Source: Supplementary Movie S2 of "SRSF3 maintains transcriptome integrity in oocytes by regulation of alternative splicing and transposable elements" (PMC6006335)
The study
The authors delete Srsf3, which encodes a splicing factor, specifically in mouse oocytes (Zp3-Cre+, Srsf3 f/f) and test what the protein does in fully grown germinal vesicle (GV) oocytes, which are arrested at prophase I.

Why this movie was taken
It is part of the live imaging of in vitro meiotic maturation, comparing control and mutant oocytes. This is one mutant oocyte, labelled KO-1; a control and a second mutant are in companion movies. The oocyte was injected with RNAs for EB3-mEGFP (microtubules, green) and H2B-RFP (chromosomes/DNA, here apparently the red/orange signal). Left panel: fluorescence; right panel: what appears to be the transmitted-light view of the same oocyte. Spinning-disk confocal, 63x objective. The printed clock, read as hours:minutes, runs from 00:00 to 22:10 over 134 frames, so about 10 min per frame. No scale bar is visible in the sampled frames.

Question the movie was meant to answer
How do the germinal vesicle, chromosomes and microtubules of an oocyte without SRSF3 behave over time in maturation culture?

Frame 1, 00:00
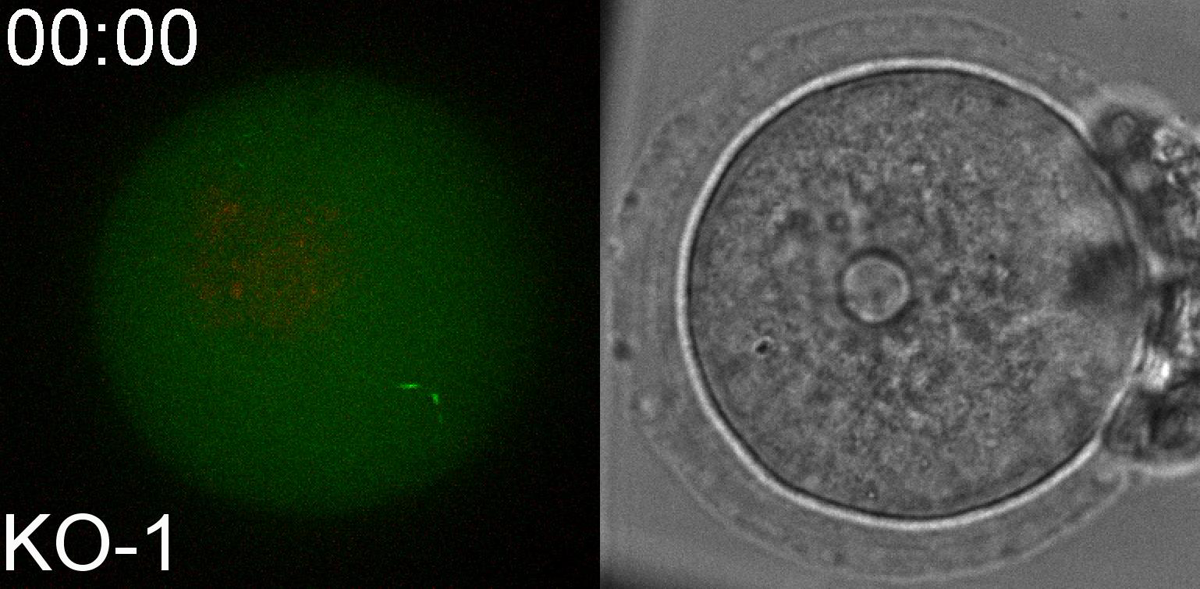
This is a fully grown mouse oocyte held in prophase I inside its zona pellucida, with a few follicle (cumulus) cells still attached on one side. In other work, arrest depends on high cAMP, which keeps CDK1-cyclin B inactive. Once that inhibition lifts, CDK1 normally dissolves the nuclear envelope (germinal vesicle breakdown, GVBD) within a few hours. The chromosomes condense, acentriolar microtubule-organizing centres (MTOCs) build a spindle, and it migrates to the cortex to extrude a polar body. Transcription is largely silent by this stage, so maturation runs on transcripts stored and spliced during growth. Deleting Srsf3 in the growing oocyte therefore tests whether that stored RNA can support meiotic resumption.

At time zero the oocyte appears still arrested. The round, refractile nucleolus is sharp in transmitted light, and H2B-RFP lies in a broad, faint patch around it with a few brighter spots, as expected for chromatin within an intact germinal vesicle rather than condensed chromosomes. The H2B signal is weak, probably because little protein has yet been made from the injected RNA. EB3 is mostly diffuse in the cytoplasm and about a tenth dimmer over the nucleus, as expected if an intact envelope keeps it out. There is no spindle; a few short bright streaks away from the nucleus are probably microtubules at a cytoplasmic MTOC.

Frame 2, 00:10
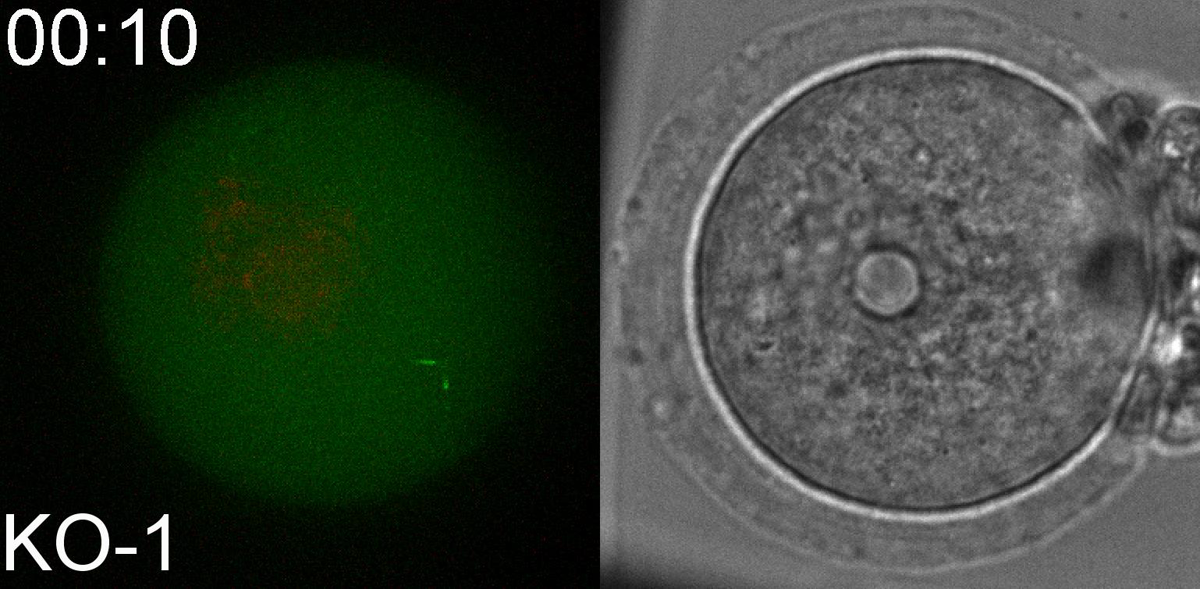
The oocyte remains in prophase I arrest, with no visible step toward GVBD in these ten minutes. Its nucleolus is still round and sharply bounded. H2B-RFP still marks loose chromatin spread over a broad nuclear area, with no compact chromosomes, so CDK1 activity has probably not crossed the threshold for envelope breakdown. This early, a control oocyte could look the same, so the persistence says nothing yet about losing SRSF3. The H2B patch is slightly clearer, which may mean that newly translated protein is loading onto chromatin, though a small focus shift could do the same.

The paired EB3 streaks persist in nearly the same part of the cytoplasm. Individual EB3 comets on growing plus ends normally last seconds to a minute or so, so this is more likely a long-lived microtubule bundle or repeated growth from one site. That leaves the earlier MTOC interpretation possible but unproven. EB3 elsewhere stays diffuse, with no spindle forming.

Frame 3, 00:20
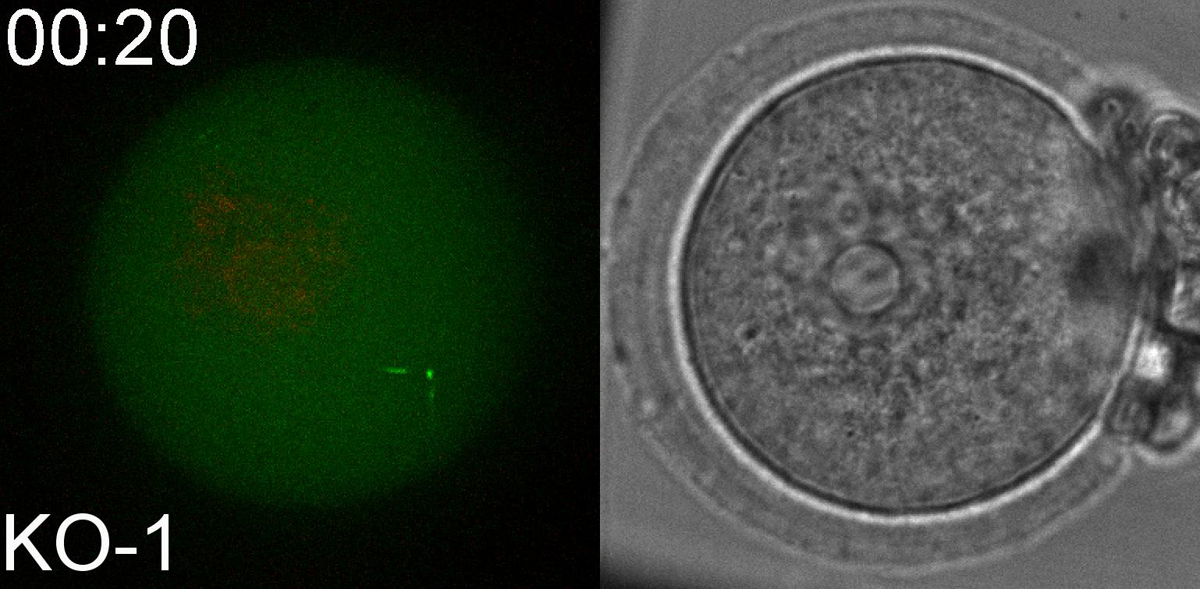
The mutant oocyte is still arrested with its germinal vesicle apparently intact. The nucleolus remains a single round body, and H2B-RFP still marks loose chromatin around it rather than condensed chromosomes. The nucleolus looks slightly larger and softer-edged, but the cytoplasm and attached cumulus cells change texture too, so a focus shift explains this better than nucleolar disassembly. Twenty minutes is still too early to call the arrest abnormal.

The EB3 streaks have now lasted through three time points, and they moved largely with the drifting oocyte, which strengthens the case for a stable cytoplasmic microtubule structure. Within it, one element is now a brighter compact spot with a faint tail, and the other lies a little farther away. That could be modest remodelling of a bundle, or a different part of it entering the optical section. EB3 shows no microtubule array gathering around the nucleus, so spindle assembly has not begun.

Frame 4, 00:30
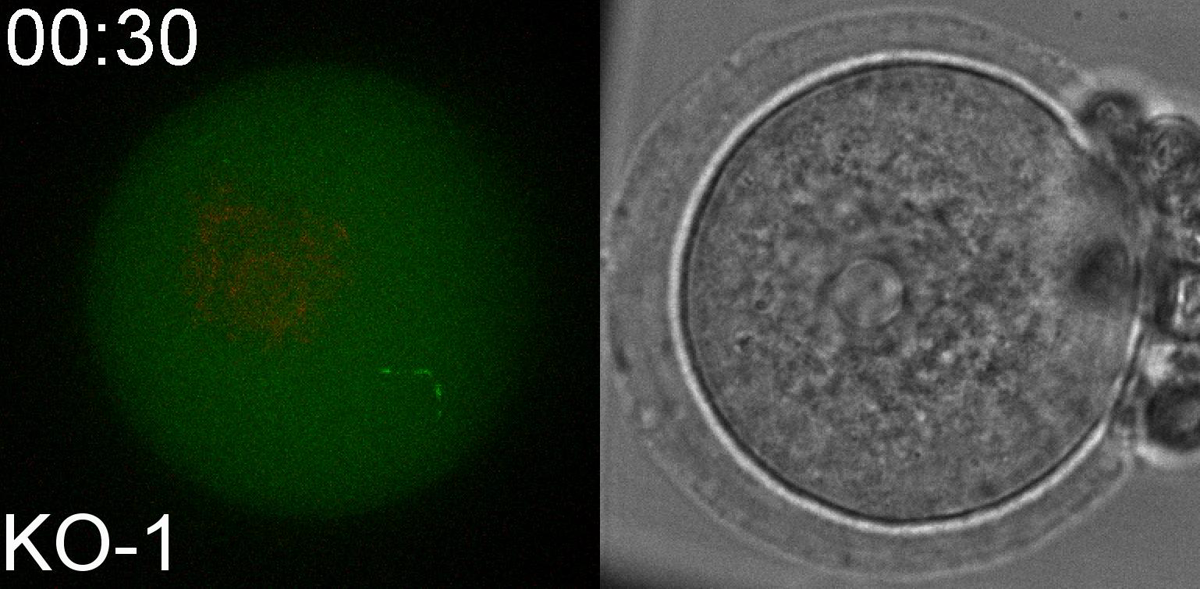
The mutant oocyte is still in prophase I, and its germinal vesicle appears intact. The nucleolus remains a single round body. Its fainter rim came with a change in cytoplasmic and cumulus-cell texture, so a focus shift explains it better than disassembly. H2B-RFP now shows the chromatin a little more clearly as a loose mesh filling the nuclear area, with a hint of a rim around the nucleolus. In other work, chromatin surrounding the nucleolus marks fully grown, transcriptionally silent oocytes, but this signal is too noisy to assign that state. No condensed chromosomes are visible.

The EB3 streaks now line up as a broken, sharply bent track, with segments bridging much of the earlier gap. The two elements I described separately are therefore probably parts of one bent microtubule bundle, with EB3 on growing ends along it, though more of it may simply have entered the optical section. This fits a compact MTOC focus less well. EB3 still shows no spindle.

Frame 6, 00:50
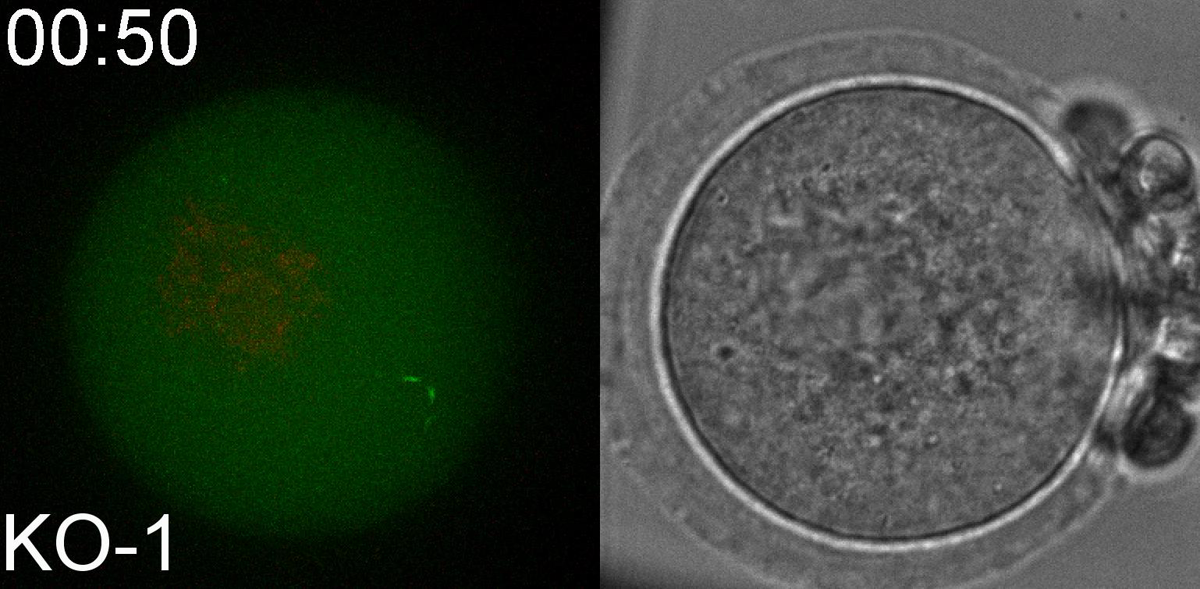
The mutant oocyte most likely remains in prophase I, although its nucleolus is no longer sharply outlined. It was still a clear round body at 00:40, then gave way to faint, blurred contours at 00:50. Losing this outline is one sign of GVBD, so nuclear disassembly cannot be excluded from transmitted light alone. However, H2B-RFP still marks chromatin as a loose mesh over a similarly broad area, with no gathering into condensed chromosomes. The attached cumulus cells also changed appearance over the same ten minutes as the oocyte drifted, so a shift in focal plane or slight rotation is the likelier cause. If the nucleolus reappears, GVBD can be set aside.

The EB3-marked microtubule track persists but looks shorter, mainly because segments on its nuclear side have faded, and it lies slightly farther from the chromatin. The bundle may be partly depolymerising or repositioning, or may have tilted out of the optical section. EB3 still shows no microtubules gathering around the chromatin, which also argues against spindle assembly.

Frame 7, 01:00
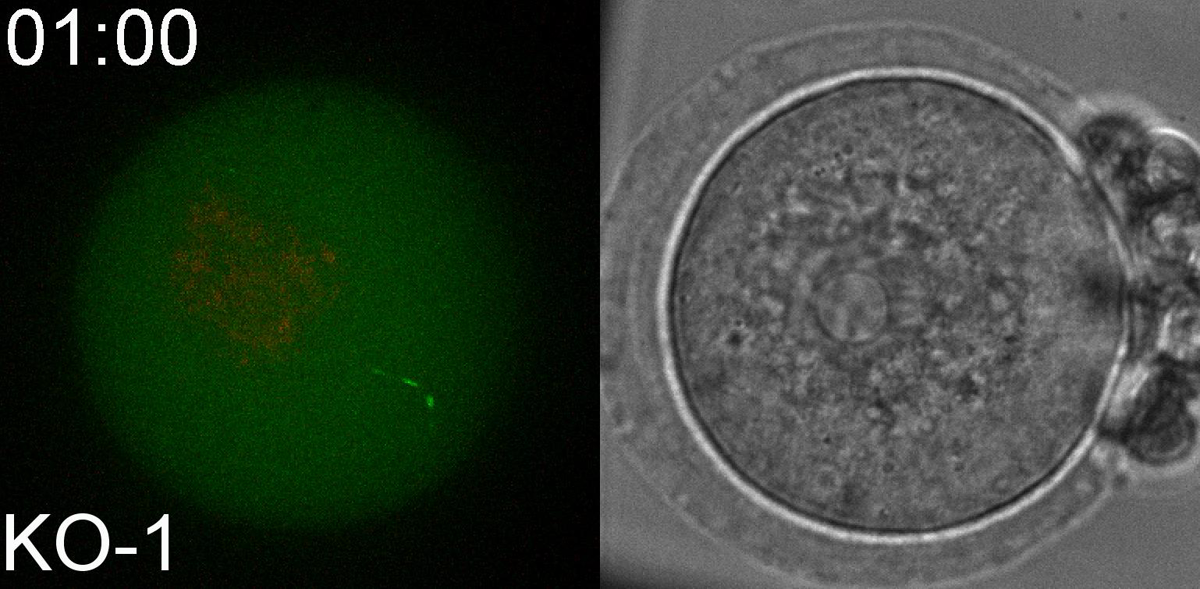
The mutant oocyte is still in prophase I: its nucleolus is back as a single, sharply bounded round body lying within the H2B-RFP patch. A nucleolus that had dispersed at GVBD would not be expected to reform within ten minutes while the chromatin stayed unchanged, so the blurring at 00:50 was a focal shift or slight rotation, and GVBD can be set aside for that time. H2B-RFP still marks a loose mesh of chromatin over a similar area, with no condensed chromosomes. The companion control has already lost its nucleolus by 00:30 on its own clock and gathered condensed chromosomes by 01:00. This oocyte is therefore behind that control, but one control does not set the range and neither movie states its release time.

The EB3-marked track again reaches toward the nucleus, as a fine, broken line leading away from the brighter segments. Its shortening at 00:50 was therefore not a lasting loss of the bundle. The microtubules may have regrown along the same path, or that stretch may simply have tilted back into the optical section. EB3 shows no array around the chromatin.

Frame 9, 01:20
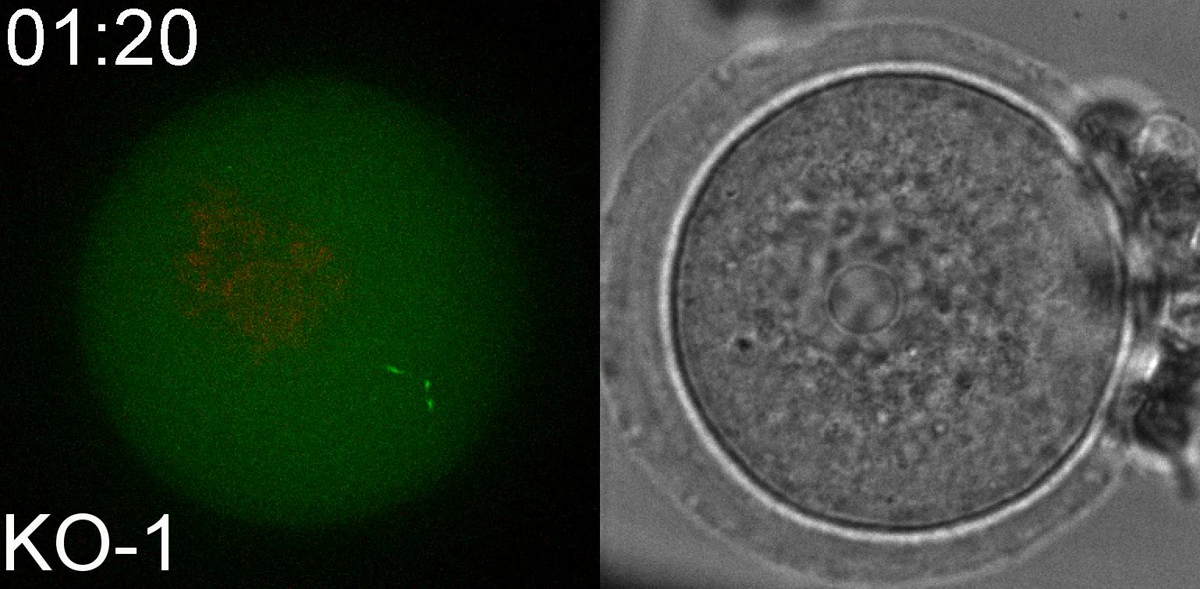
The mutant oocyte remains in prophase I at 80 minutes. Its nucleolus softened slightly at 01:10 but is again a single, sharply outlined body, so it has not disassembled as it would around GVBD. The envelope itself is not clearly traceable in transmitted light, but EB3 stays dimmer over the nucleus than in the surrounding cytoplasm, which fits an envelope that still keeps it out.

H2B-RFP now resolves the chromatin into somewhat more distinct strands and clumps with darker gaps, including a possible arc along part of the nucleolar edge. Early condensation could produce this, but the chromatin still spreads over about the same area with no separate bivalents. More H2B loading is likelier, since the signal is still rising, and the crisper nucleolus suggests a better focal plane as well.

The EB3-marked track keeps its bend but now appears as three short segments, the fine line toward the nucleus having shortened. EB3 is probably redistributing along a persistent bundle as microtubule ends grow and shrink, although tilt could hide some stretches. No microtubule array surrounds the chromatin.

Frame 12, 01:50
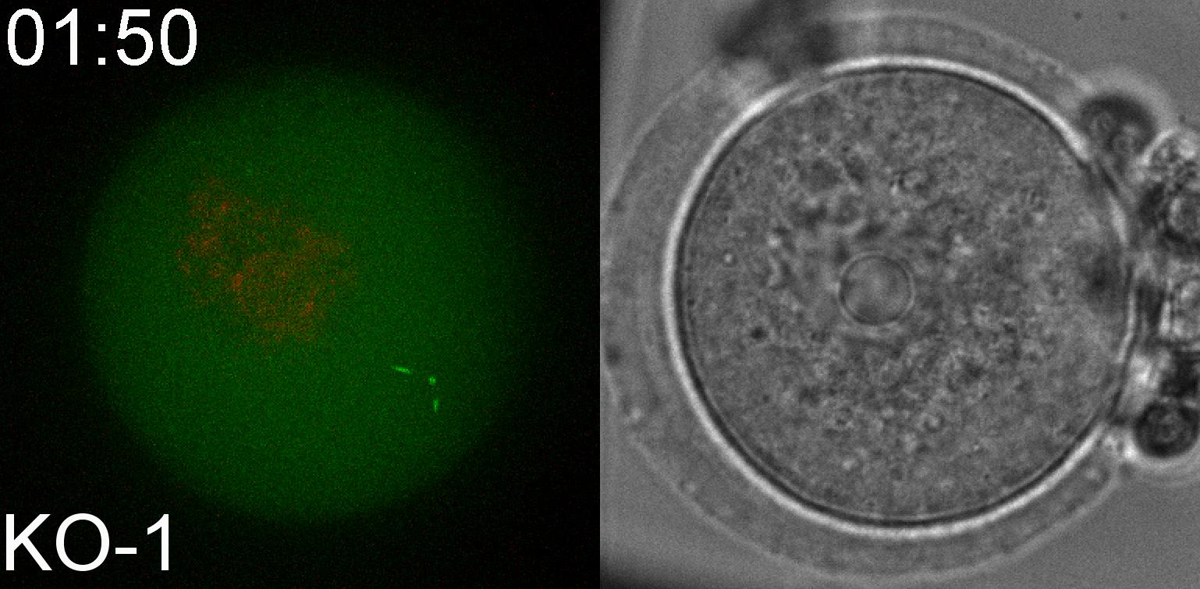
The mutant oocyte is still in prophase I at 1 h 50 min. Its nucleolus blurred at 01:30 but was a sharp, single round body again by 01:40 and stayed so. This repeats the earlier focal fading and again argues against GVBD.

H2B-RFP still marks chromatin as a loose mesh over about the same area, with one brighter clump beside the nucleolus. The strands that stood out at 01:20 have not shortened or thickened into bivalents, which weakens the early-condensation reading. CDK1 activity has therefore probably not risen enough to drive condensation and envelope breakdown. In other work, 83% of control oocytes had undergone GVBD two hours after release from milrinone (PMC4616058), and the companion control already has EB3 gathering around condensed chromosomes at this clock time. Delay is becoming a real possibility, but the release time here is unknown.

The EB3-marked bundle keeps its bend and its place in the cytoplasm. Its middle segment has shrunk to a compact spot, probably local microtubule turnover or tilt. No microtubule array has formed around the chromatin.

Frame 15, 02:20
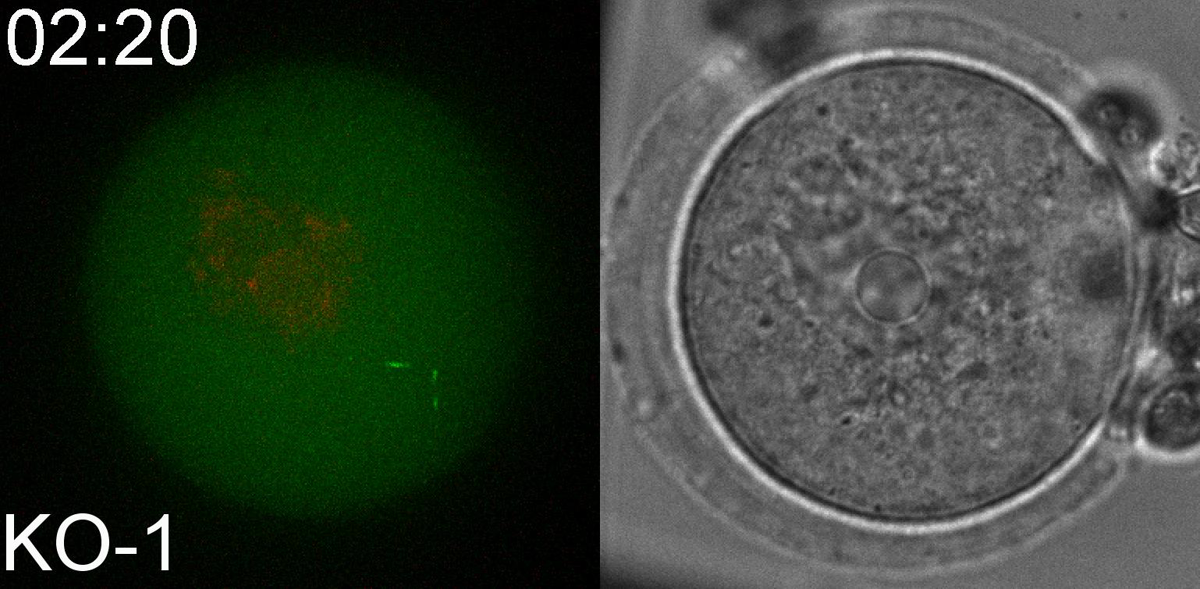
The mutant oocyte holds its prophase I arrest through 2 h 20 min, and its nuclear organisation is stable as well as unbroken. The nucleolus stays a sharp, single round body throughout this half hour. The brighter H2B-RFP clump keeps its place at the nucleolar edge as the two drift together, so it is probably chromatin attached to the nucleolus, perhaps a pericentromeric cluster. H2B also forms a denser, rounded patch where the nucleolus lies, which could be a chromatin shell around it, but the signal is still too weak to assign the surrounded-nucleolus state. No bivalents have condensed, so CDK1 has probably still not been activated enough for GVBD. Delay looks more plausible, though a slower control could still look like this.

In the EB3-marked bundle, the compact middle spot lengthened again by 02:00, so its earlier shrinkage was reversible turnover or tilt. No microtubules gather around the chromatin.

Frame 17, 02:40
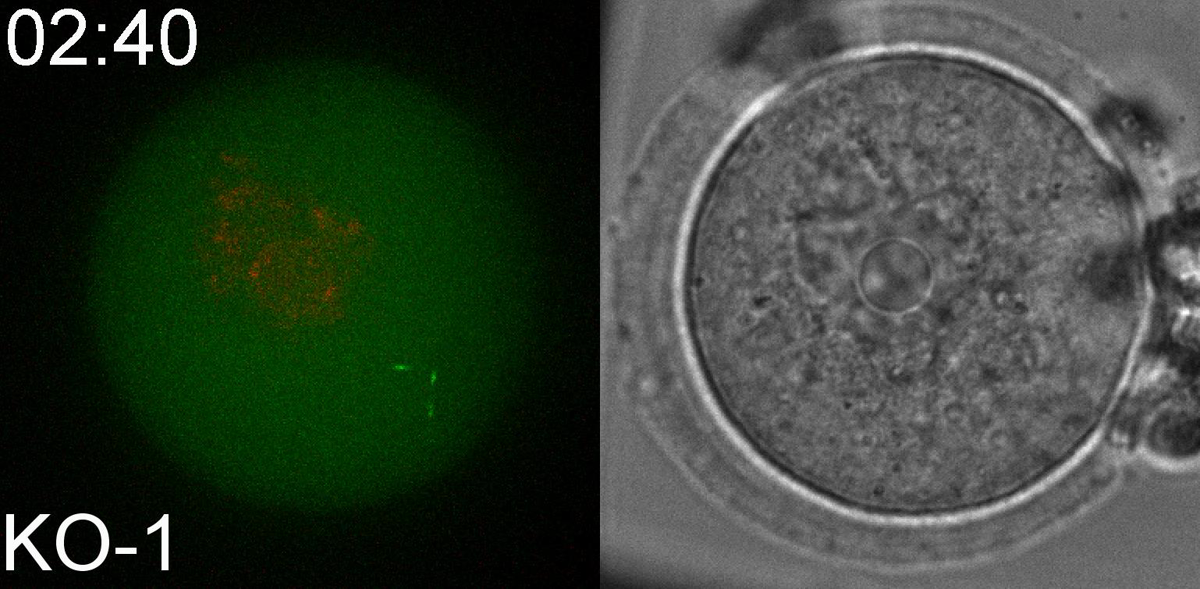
The mutant oocyte is still in prophase I at 2 h 40 min, with its germinal vesicle apparently intact. The nucleolus stays a sharp, single round body. A faint curved contour on its far side from the cumulus cells now roughly follows the edge of the H2B-RFP patch. This may be part of the nuclear envelope, which would be more direct support for its integrity, though cytoplasmic texture could mimic it.

H2B now traces a weak, broken ring matching the nucleolar outline. A second bright clump, faintly present since about 01:30, stands out on the side opposite the persistent one. This strengthens the case for chromatin attached around the nucleolus, though the ring is only slightly brighter than the disc inside it. Much chromatin still spreads through the rest of the nucleus, so a fully surrounded nucleolus is not established. No bivalents have condensed, consistent with CDK1 activity remaining low.

The EB3-marked bundle keeps its bent path while its segments shorten and shift slightly, and no spindle microtubules gather around the chromatin.

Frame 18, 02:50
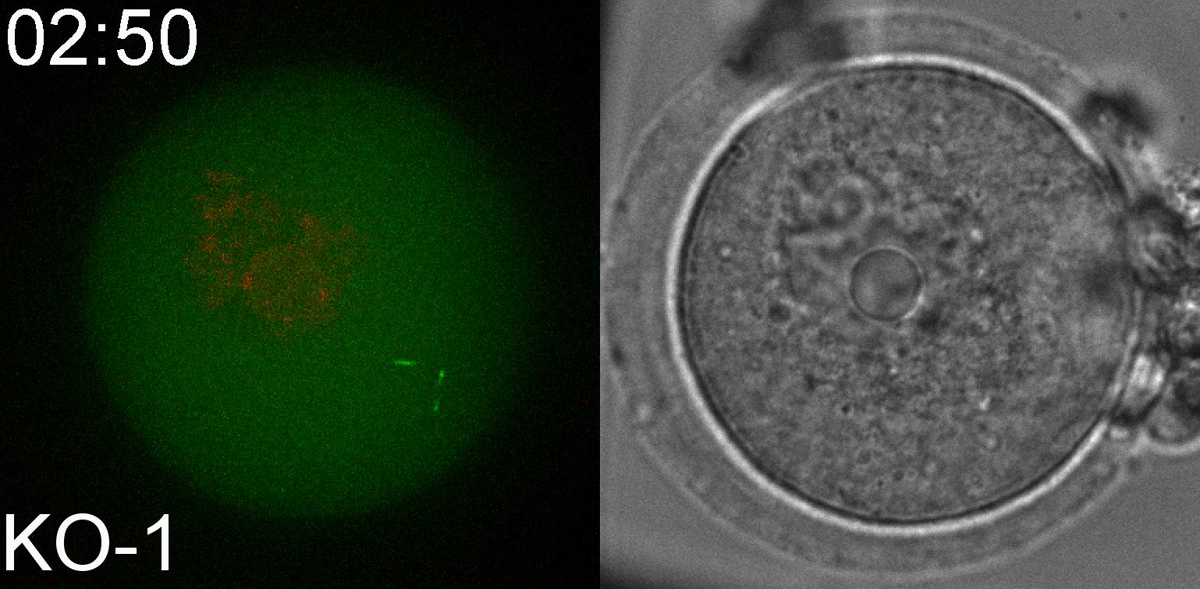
The mutant oocyte remains in prophase I at 2 h 50 min, with no step toward GVBD. Its nucleolus is still a single, sharply bounded body. Both bright H2B-RFP clumps keep their places on opposite sides of it, even though the oocyte drifted and the cumulus cells changed appearance through movement or a focus shift. The second clump is therefore unlikely to have been a one-frame focus effect, which supports chromatin attached at the nucleolar surface, although the looser mesh still fills the rest of the nucleus.

The contour on the nucleus's far side from the cumulus cells persists along the edge of the H2B patch, now with curved folds just inside it. That makes a nuclear envelope boundary somewhat more likely, perhaps with an irregular outline, but cytoplasmic texture is not excluded. No bivalents have condensed.

The EB3-marked bundle keeps its bend, with the segment nearest the nucleus slightly longer, probably microtubule turnover or tilt, and no spindle is forming.

